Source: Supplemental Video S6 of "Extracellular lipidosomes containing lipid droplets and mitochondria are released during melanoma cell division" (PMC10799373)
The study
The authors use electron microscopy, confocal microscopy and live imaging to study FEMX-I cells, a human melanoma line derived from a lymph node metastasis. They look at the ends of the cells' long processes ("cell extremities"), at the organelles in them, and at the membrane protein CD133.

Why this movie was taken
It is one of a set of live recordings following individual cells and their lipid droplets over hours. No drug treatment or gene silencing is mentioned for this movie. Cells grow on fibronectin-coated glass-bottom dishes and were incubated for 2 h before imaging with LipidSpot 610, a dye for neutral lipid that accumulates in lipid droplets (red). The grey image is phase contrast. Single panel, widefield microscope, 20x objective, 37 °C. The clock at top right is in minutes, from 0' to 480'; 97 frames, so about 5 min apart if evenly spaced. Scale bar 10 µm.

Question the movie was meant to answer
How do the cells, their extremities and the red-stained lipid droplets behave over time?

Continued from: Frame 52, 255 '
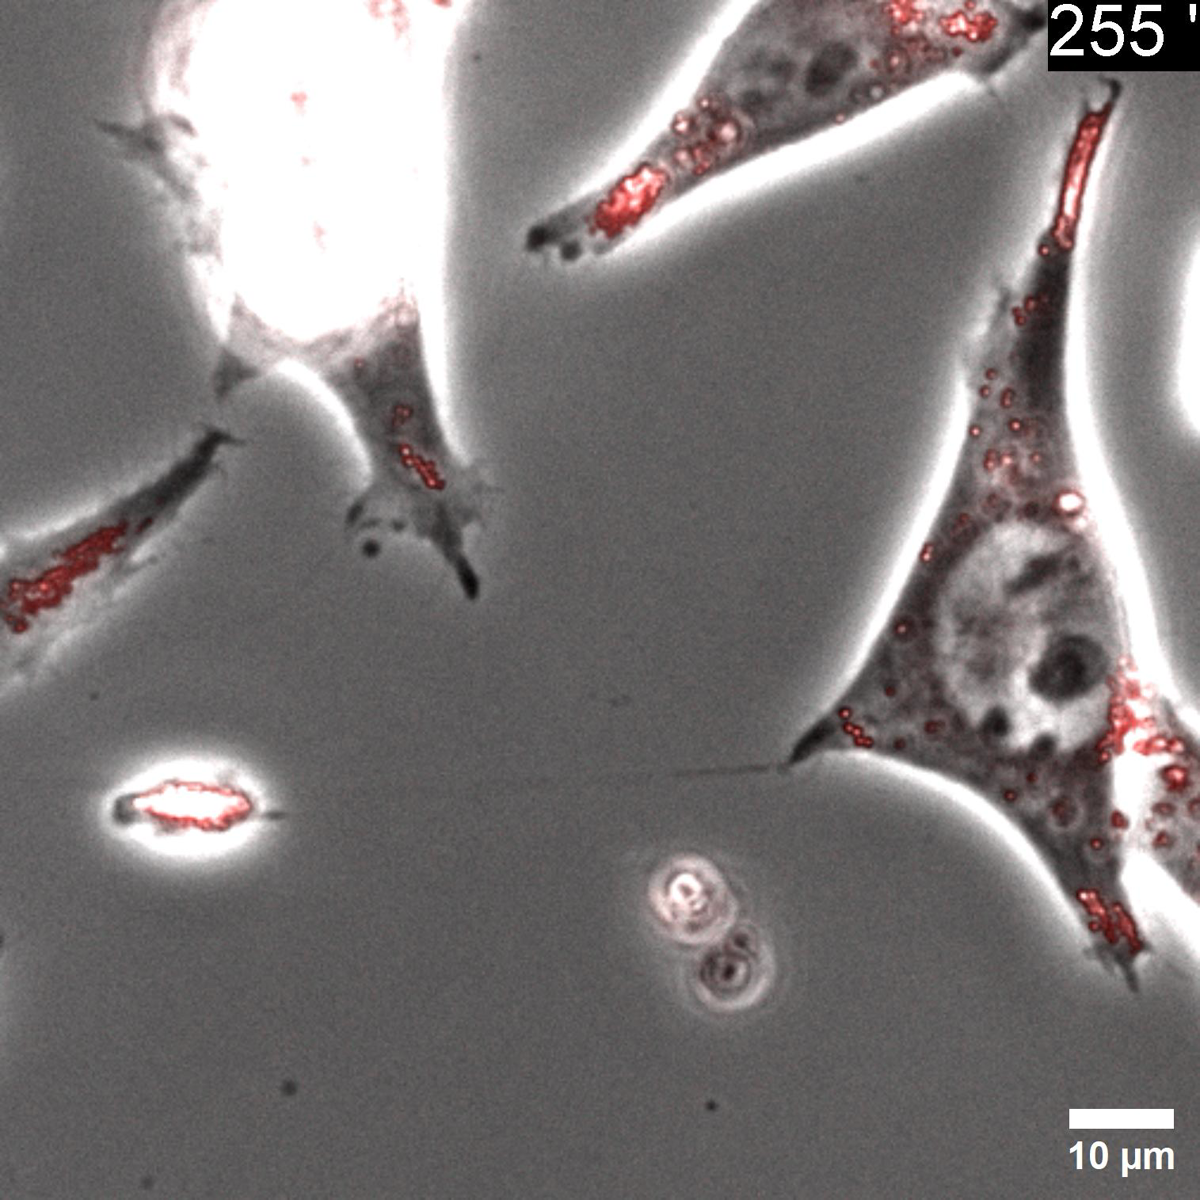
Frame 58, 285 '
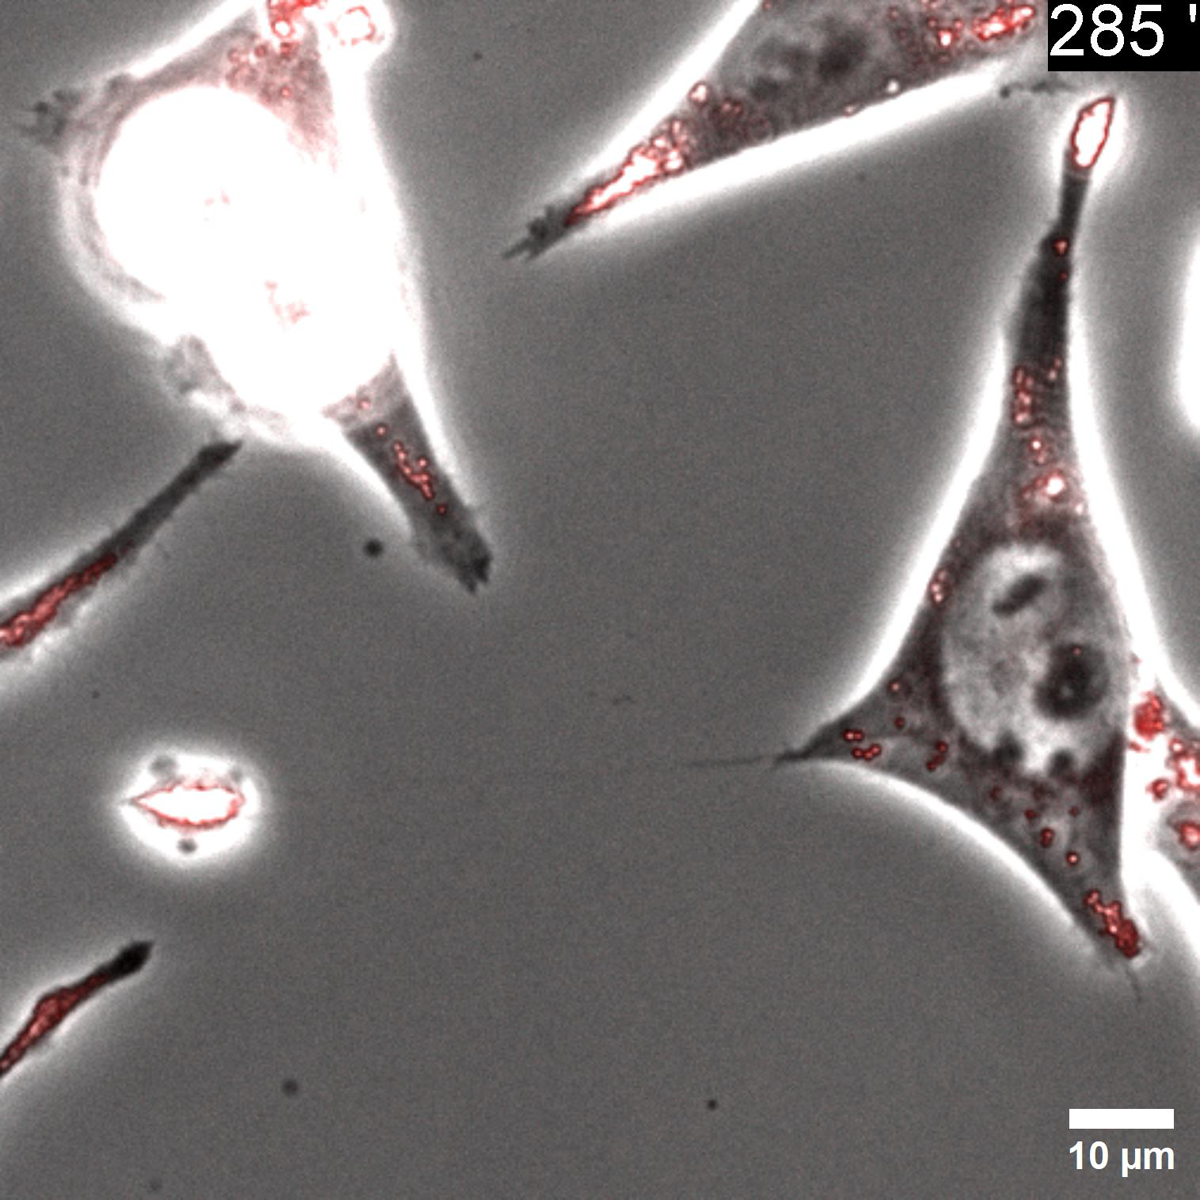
The central cell's upper extremity is swelling at its end again, so its thin rod was temporary. From 270' the rod thickens, and by 285' it has shortened to about 7 µm and rounded, its fine tip pulled in and most droplets packed above a neck holding only a few. Weaker tip traction with cortical contraction could explain this. The lower clump stays at its end.

The daughters separate again into two rounded lobes, the lower one nearing the process below while its tip stays anchored and narrows. They are not clearly re-spreading; glare leaves ownership of the thin veils around them uncertain.

Beside the stranded piece, the slender process stalls as the lobes reach its tip and its leading droplets fall back about 4 µm, probably as it stretches. Below the piece, a process probing the same place as the one withdrawn by 235' returns as a droplet-free ruffle by 265', with droplets evident behind its tip by 275', again protrusion first.

Two small round bodies, one showing LipidSpot signal at 265', drift in from outside and touch the central cell at 270'. They are gone by 275', having detached or passed out of view; uptake is not shown.

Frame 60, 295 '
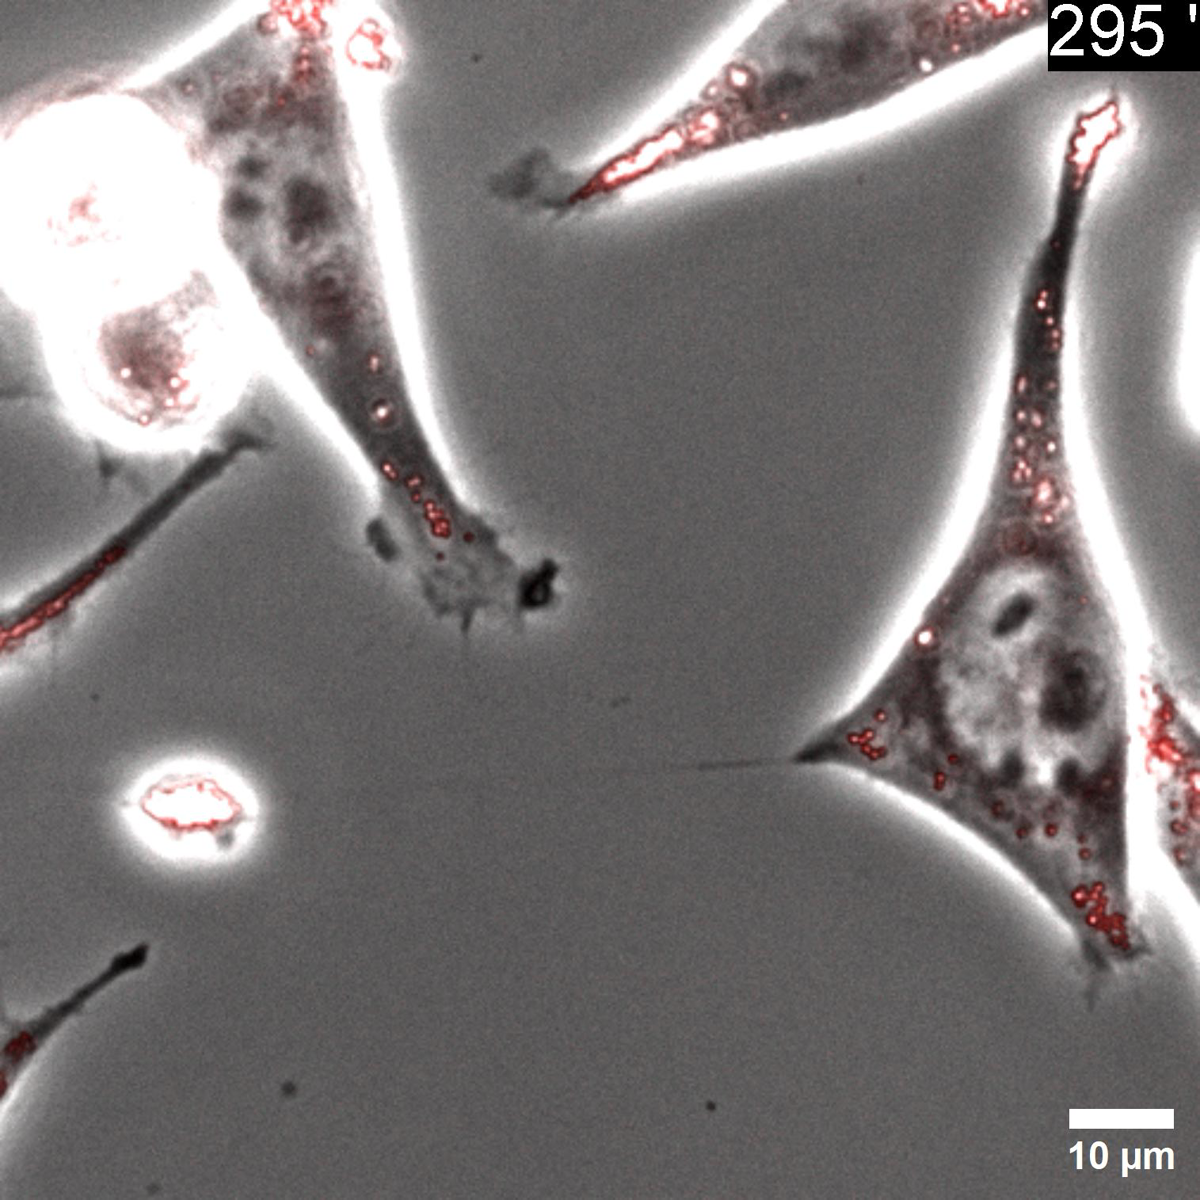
The two daughters move off the cell above, and at least the lower one has begun to flatten. The lower shifts first, by 290'; by 295' both have moved sideways, about 10–14 µm in total. Substrate traction by the daughters or narrowing of the cell beneath could have displaced them. The lower daughter's thinning glare reveals separate droplets, strengthening the case that it inherited some, while the exposed nuclear region shows that the pair had lain over the cell above.

That cell widens its tip into a fan, and its droplet cluster follows by about 5 µm but stays behind the ruffles. By 295' the fan's edge has reached the isolated dark body, which had stayed in one place since 0', and a ruffle now lies where it sat. A round, LipidSpot-lined body about 5 µm wide also rides on this cell's flank; it could be another shed fragment or a rounded-up protrusion.

In contrast, the lower process near the stranded piece keeps its tip anchored while thinning, and its droplets retreat over 10 µm by 290' before returning slightly. Cytoplasm drained by contraction fits best, though motors remain possible; droplets can leave an extremity without its withdrawal.

The central cell keeps both terminal droplet pools. Its side corner retracts about 2 µm, leaving a probable retraction fibre.

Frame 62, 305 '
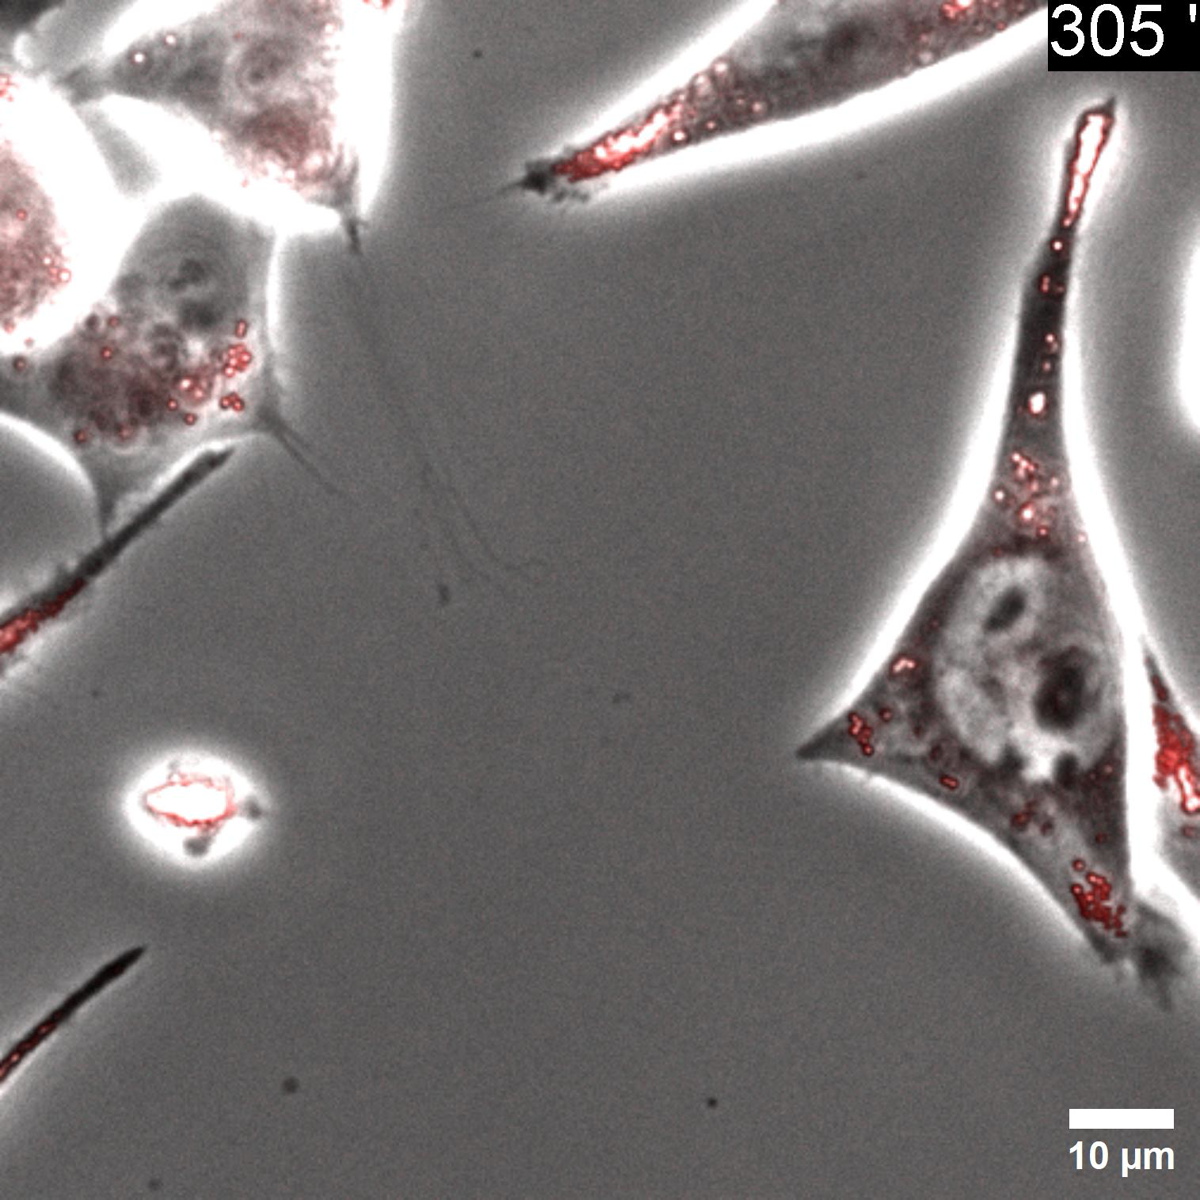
The cell above has given up its long downward extremity. Its fan collapses into a narrow tip by 300', then the tip recoils about 30 µm within 5 minutes while the nuclear region moves about 12 µm the same way. Lost tip adhesion, followed by myosin contraction and elastic recoil, fits this speed. Thin retraction fibres mark the abandoned path, and its droplets were apparently drawn back into the body, since none remain visible along it. The dark body that the fan had reached is gone from the substrate by 300', so it was dragged away or taken up.

The stranded piece has probably lost its last link: the thread to the central cell's side corner is still traceable at 300' but gone at 305', some 235 minutes after the tear. The two ends scarcely move, so the tether probably snapped or let go of one cell.

At 300' the neighbour across the gap brings its tip almost against the cell above, then withdraws about 8 µm by 305'. Contact repulsion could have helped, though the fan had already collapsed.

The lower daughter spreads into a cornered shape, exposing its nucleus and a cluster of droplets. This confirms that it carries droplets; the upper daughter remains rounder.

The central cell's upper swelling stretches back into a rod, while a droplet-free ruffle, probably its own, opens beyond the lower clump.

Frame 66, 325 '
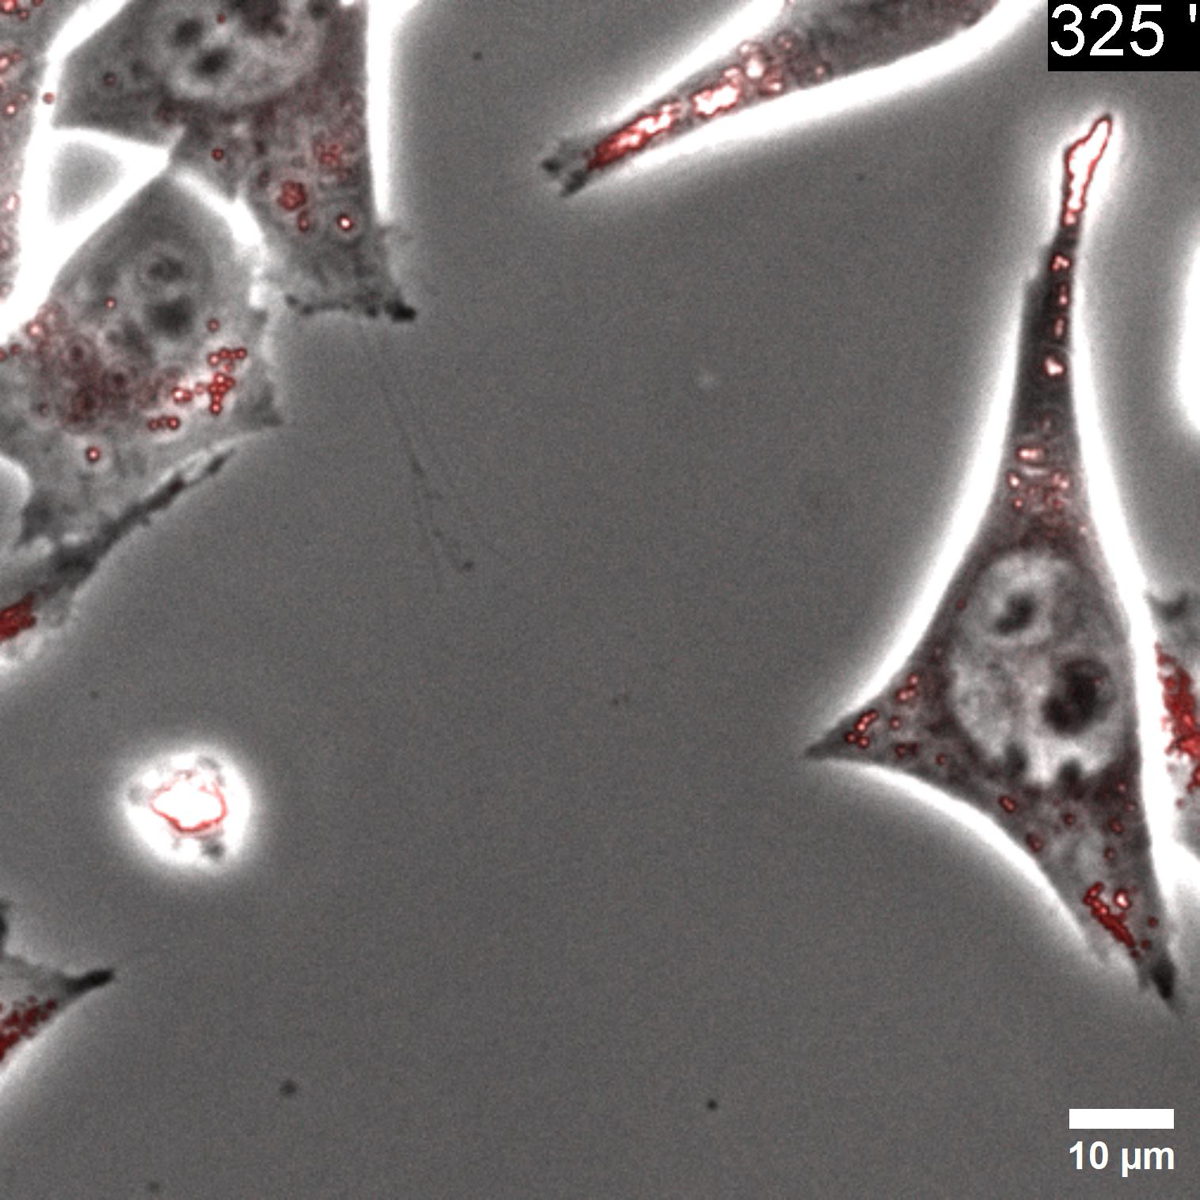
The cell above starts protruding again in the direction it has just abandoned, so the 305' recoil ended one extremity without redirecting the cell. By 310' it pushes a ruffled fan about 7 µm past its recoiled corner, beside the old retraction fibres. The front then stalls and broadens while the body flattens, exposing the nucleus. This fits rapid actin-driven protrusion followed by re-adhesion. Its droplets stay several micrometres behind the ruffles; thinning glare may account for some of their apparent arrival.

The lower daughter fills its corners with thin lamella and spreads against the process below, consistent with post-mitotic re-adhesion.

Below the stranded piece, the slender process turns into a droplet-free fan at 315', then narrows at its tip as droplets return by 320', so droplets leave and re-enter as extremities reshape.

In the central cell, the lower ruffle narrows into a continuous tip by 310', supporting its ownership, and the clump edges toward it. The upper end stays loaded. The stranded piece rounds up in place.

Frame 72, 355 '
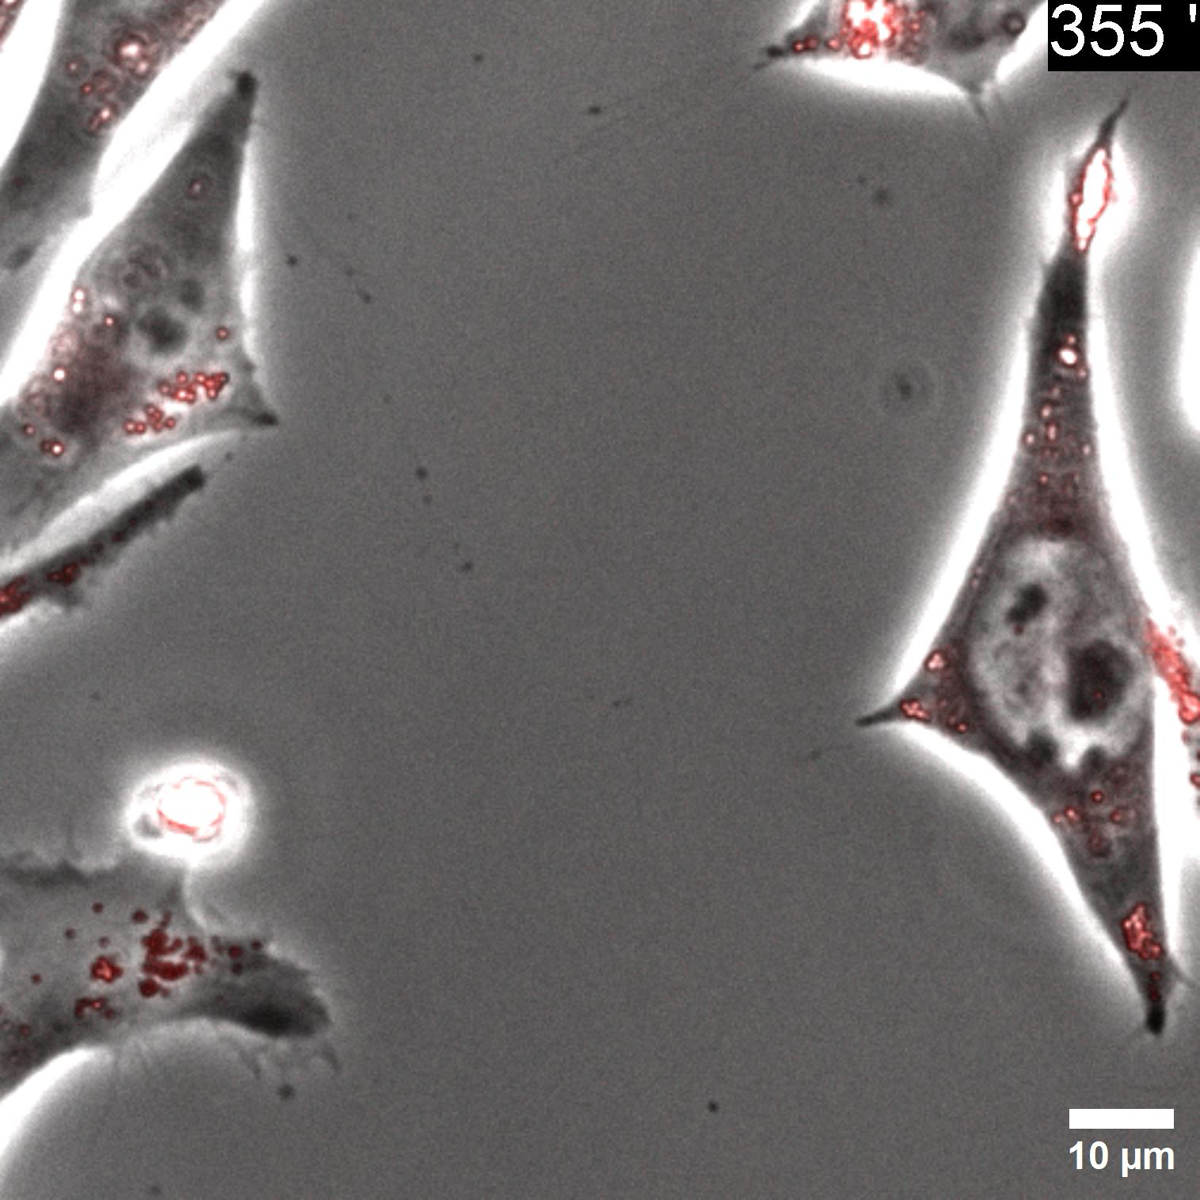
The cell above finally loses its restarted extremity. Its fan narrows to a point by 340'–345', and by 350' the extremity and body have withdrawn, so the 325' re-spreading did not hold. Adhesion loss at a shrinking tip, then contractile recoil, fits both its retreats. Its retraction fibres fade to separate beads, a plausible origin for such remnants. The lower daughter now shows a droplet-poor process in the vacated space, either exposed by the withdrawal or newly extended.

The neighbour across the gap opens a side ruffle by 335', before its old tip recoils about 20 µm between 340' and 350'; its filed droplets bunch near the body. Below the stranded, still rounded piece, a process advances about 20 µm, fans out by 350', then fills with droplets by 355', again protrusion first. By contrast, droplets file outward in the process beside the daughter while its tip shortens about 3 µm, so loading does not require tip advance.

The central cell keeps both terminal pools; a thin spike regrows above, and its side corner retracts about 5 µm, leaving a retraction fibre.

